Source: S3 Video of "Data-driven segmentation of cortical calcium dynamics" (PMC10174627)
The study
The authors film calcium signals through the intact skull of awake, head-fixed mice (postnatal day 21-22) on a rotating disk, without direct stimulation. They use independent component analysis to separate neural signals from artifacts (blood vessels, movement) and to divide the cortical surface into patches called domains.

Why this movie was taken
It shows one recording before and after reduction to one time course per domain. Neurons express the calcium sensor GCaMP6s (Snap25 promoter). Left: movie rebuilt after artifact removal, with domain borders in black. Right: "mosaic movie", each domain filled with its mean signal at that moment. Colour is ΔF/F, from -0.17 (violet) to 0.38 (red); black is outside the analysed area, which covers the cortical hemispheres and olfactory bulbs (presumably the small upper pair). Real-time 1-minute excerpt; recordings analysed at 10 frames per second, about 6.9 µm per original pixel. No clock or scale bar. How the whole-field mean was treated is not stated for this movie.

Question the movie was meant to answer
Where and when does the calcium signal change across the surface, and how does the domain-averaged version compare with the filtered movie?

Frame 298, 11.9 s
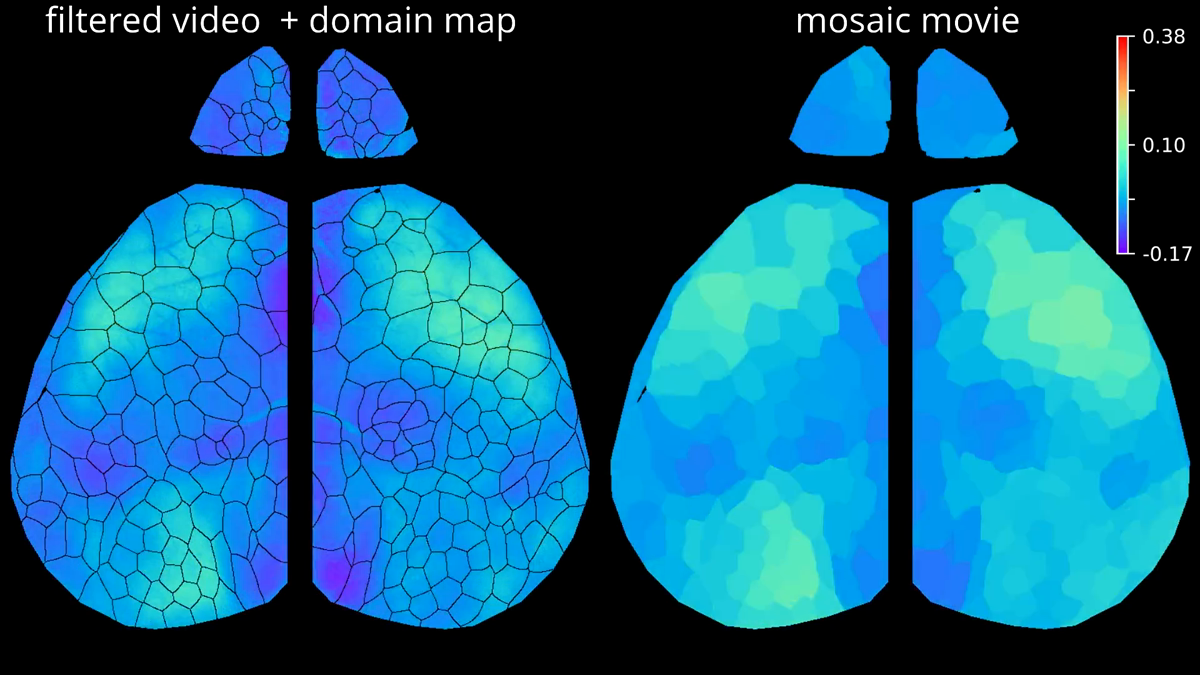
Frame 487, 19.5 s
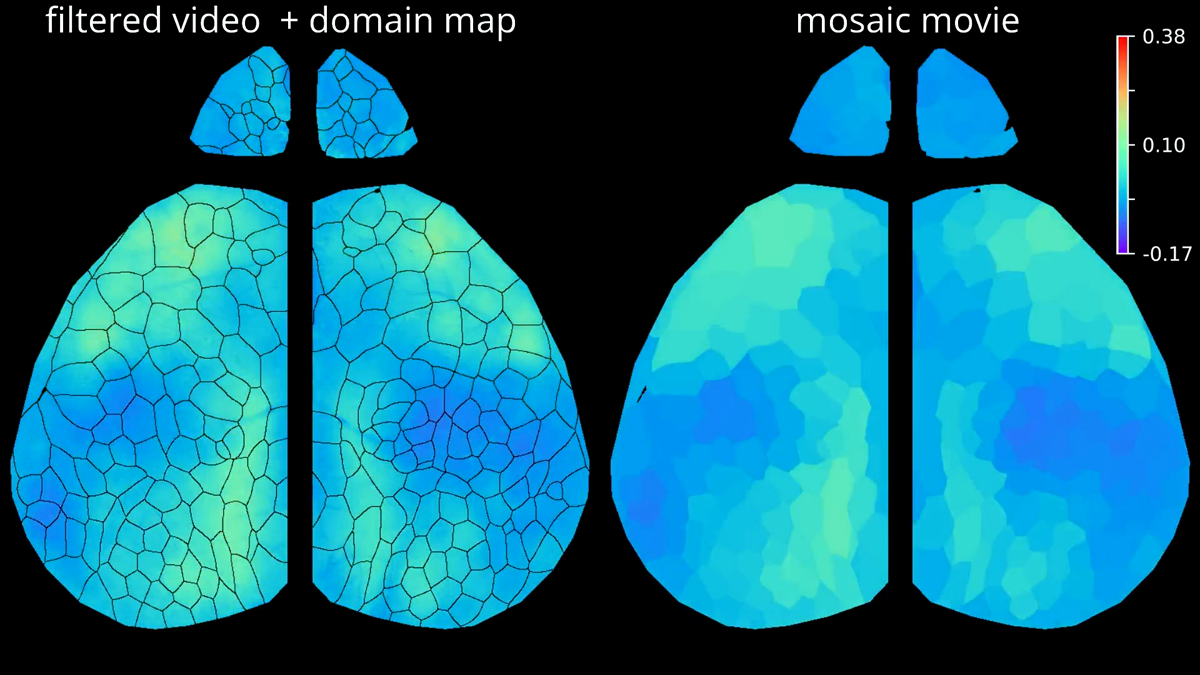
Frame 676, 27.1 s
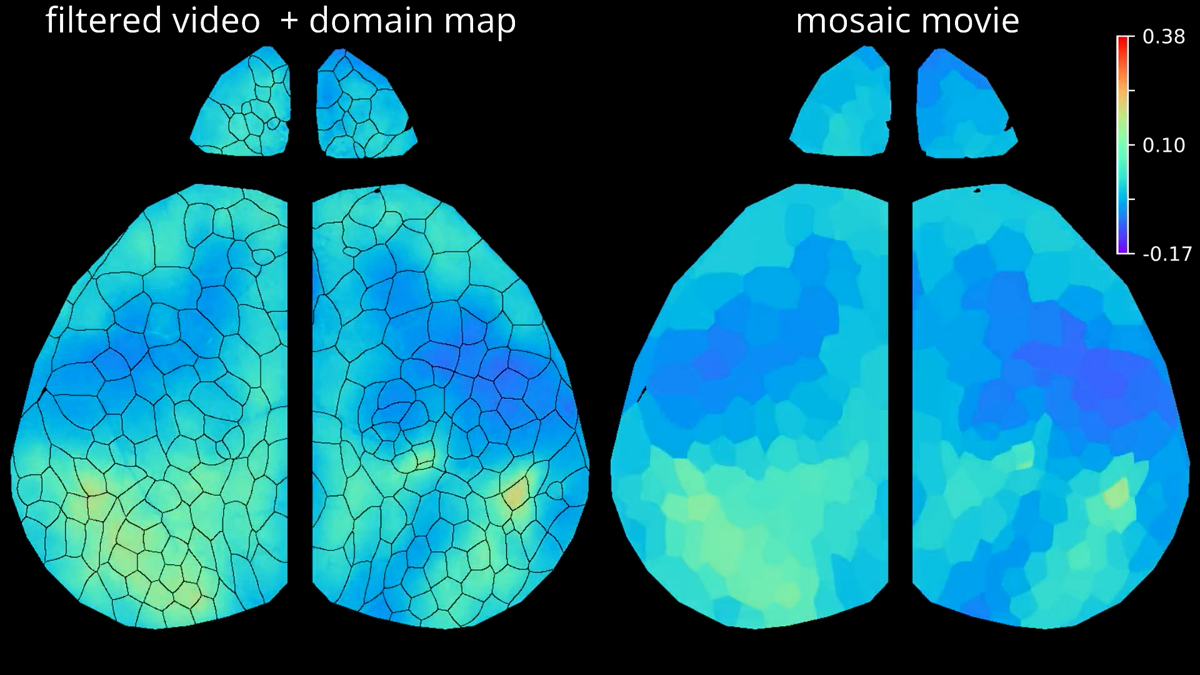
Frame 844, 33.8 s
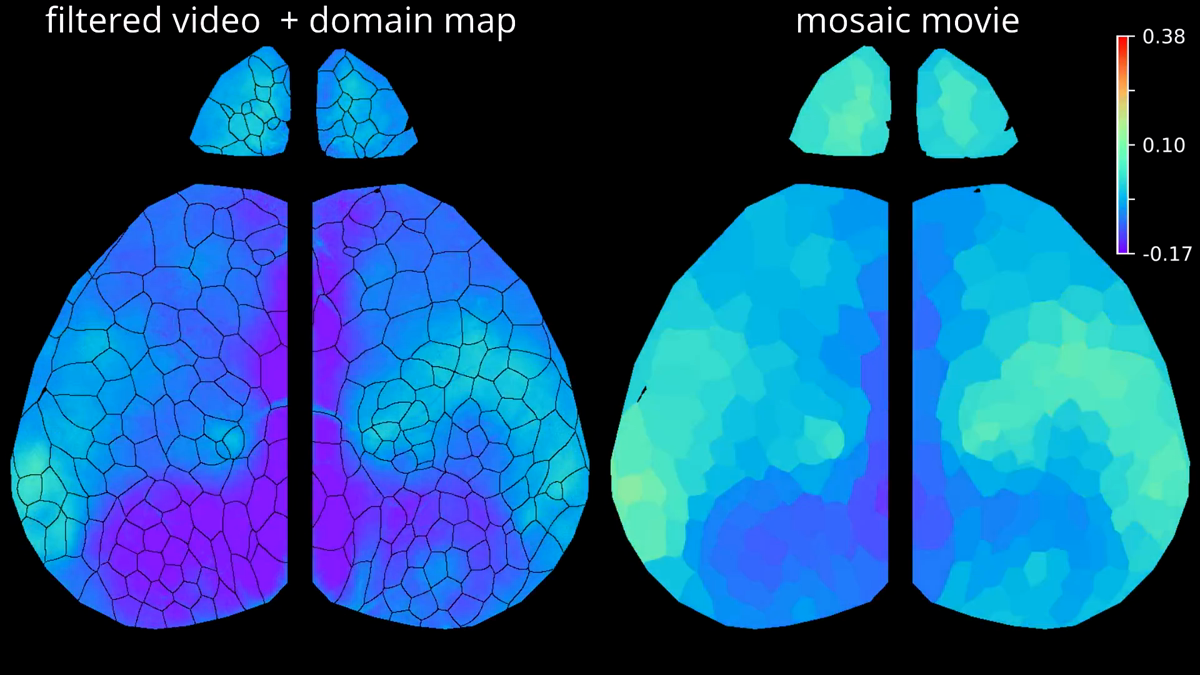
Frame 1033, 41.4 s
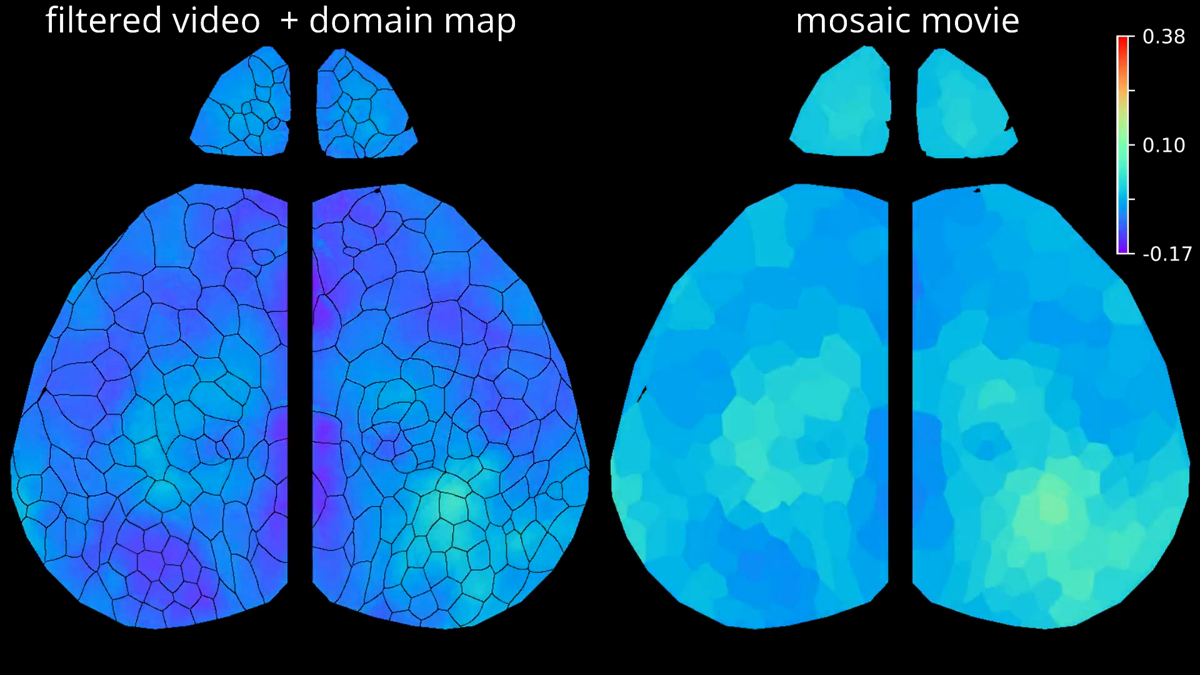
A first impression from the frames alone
A paired central module switches sign as a sharply bounded island, sometimes as a hole inside active cortex. Seen: at 18.8 s both hemispheres contain a compact low disc ringed by more active parietal, medial and lateral cortex. Similar low patches occur at 46.3 and 53.1 s, when frontal-lateral cortex around them is active, and one is visible at about 11.9 s. Nearby territory is instead a focal peak at 37.7 and 60.0 s. The earlier notes describe the active foci, but not that similar islands recur with opposite sign. Inference: limb cortex may be selectively excluded from a wider sensorimotor state, for example when the face moves while the limbs are still, or it may be locally suppressed. Lower signal alone does not prove inhibition. The positive and negative patches may also be neighbouring forelimb and hindlimb fields rather than one field.

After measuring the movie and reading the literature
Paired body-touch cortex dips and peaks together
A matching round patch in each half of a young mouse's cortex, probably the limb and body touch area, is sometimes brighter and sometimes dimmer than the cortex around it, but other cortical areas do the same and the paper already maps this patch as a unit.

First, what is missing: no paw or whisker record, limb map, reflectance channel or inhibitory-cell signal comes with these movies, so the first reader's proposals of selective exclusion with still limbs, or local suppression, cannot be tested.

The observation is partly confirmed. A round central patch in each hemisphere is sometimes a bright focus, sometimes a dark hole. Defining it only from the peaks at 37.7 and 59.9 s, it lies below its ring on both sides at 3 of the 4 named hole times. The exception is 18.8 s, the most striking frame, where the hole is smaller and more posterior-medial; at 19.0 s it passes. Under a strict bilateral test only 46.2 s of the four qualifies. Edges were not measured. The hemispheres follow each other (r 0.80), and joint dips exceed a time-shifted null (6.8% against 2.0% of frames; 0 of 451 shifts as high).

Dips and peaks repeat in 2 of 2 other movies, in unfiltered panels with the original mean: joint dips in 25 of 500 and 25 of 375 frames. The removed-artefact panel shows almost none of this contrast. Dips last mostly 0.24-0.72 s, and contrast is at most slightly negative (-0.014) after peaks. This makes vessels, motion and blood flow unlikely, not impossible.

"Switches sign" holds only for contrast with the surround. The two panels differ by whole-field offsets of -0.127 to +0.075. Nor is the patch exceptional: its dip and peak rates are typical of 221 modules, and visual cortex shows about twice as many; right visual cortex has its own hole at 18.8 s.

My reading (75%) is that this is the paper's somatosensory core, a paired module that looks like a hole when quiet beside active cortex. Against a simple version, core and ring are nearly independent (r 0.15) only after the cortical mean is removed; before that r is 0.56-0.65. At dips visual cortex is raised, but frontal cortex is not on average. Contrast rises with the whole-field signal, yet the field is not low during dips, so stillness remains unsupported. Subfields of forelimb and hindlimb probably contribute.

The paper already plots this module in Figs 7C, 9C, 10D and S13, where S13 shows it as a faint negative pair for a lateral seed. I found no description of momentary holes, but Figs 1-6 and several supplements were not opened. Related wide-field work reports modular motifs and S1 activation in walking. This is a sound but mostly expected observation, of low novelty.

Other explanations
1. Active or selective suppression of limb cortex (about 7%). For: the core falls below the cortical mean in dips (about -0.045). Against: dips are shallower than peaks and no more common than in a typical module. Lower dF/F is not inhibition. Untested.
2. Different subfields (forelimb, hindlimb) making holes and peaks (contributes 35%; under 15% as the whole account). For: the 18.8 s mismatch, sub-foci at 16.4 and 37.7 s, moderate outline overlap. Against: the peak-defined core goes low on both sides at 3 of 4 named times.
3. Vessel, motion or ICA artefact (about 3%). Against: in S1 contrast is the same in original and neural panels (r 1.0) and the artefact panel's contrast is about -0.009 to +0.005. For: a transverse vessel touches the disc edge and is visible in hole frames, though as a thin curve.
4. Haemodynamic dip after activity (about 5%). Against: dips mostly 0.24-0.72 s; no consistent negative lobe after peaks. For: mean contrast is slightly negative at 0.36 s (-0.014) and 1.4-1.8 s (-0.012 to -0.014) after peaks. No reflectance channel, so not excluded.
5. Mean subtraction creating negatives. It makes absolute sign meaningless here but not local contrast, which persists with the original mean in S1 and S2.

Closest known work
Nearest: PMC10174627 (source; opened): same paired Sc module and its negative relation to lateral cortex. Left as new: only that brief low islands are visible in single frames.
PMC5328594 (Xiao 2017; opened, passages read): spontaneous mesoscale motifs with limb and barrel networks; thalamic spikes tied to cycles of cortical inhibition/excitation. Differs: spike-triggered averages; no limb hole in the passages read.
PMC10120783 (locomotion preprint; opened, passages read): S1 nodes most active in steady walk. Differs: no compact low islands in the passages read.
PMC6510533 (search listing only): cortical fluctuations largely bilateral. Differs: not about limb islands.

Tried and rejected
Otsu outlines per frame leaked into neighbouring cortex. A fixed disc-ring template had scattered extremum positions and a lower left-right correlation, 0.48. The first peak-core script crashed after printing its table; only the printed values are used. The first colour decode used a colour-bar reading that ran into brain pixels and was redone. Dip/peak cut-offs (0.15-0.2, 0.8-0.85) and core thresholds (left 0.42, right 0.6) were chosen after viewing. In the other movies the core came from a seed placed at a visible peak. Two searches for specific motif papers did not retrieve them.

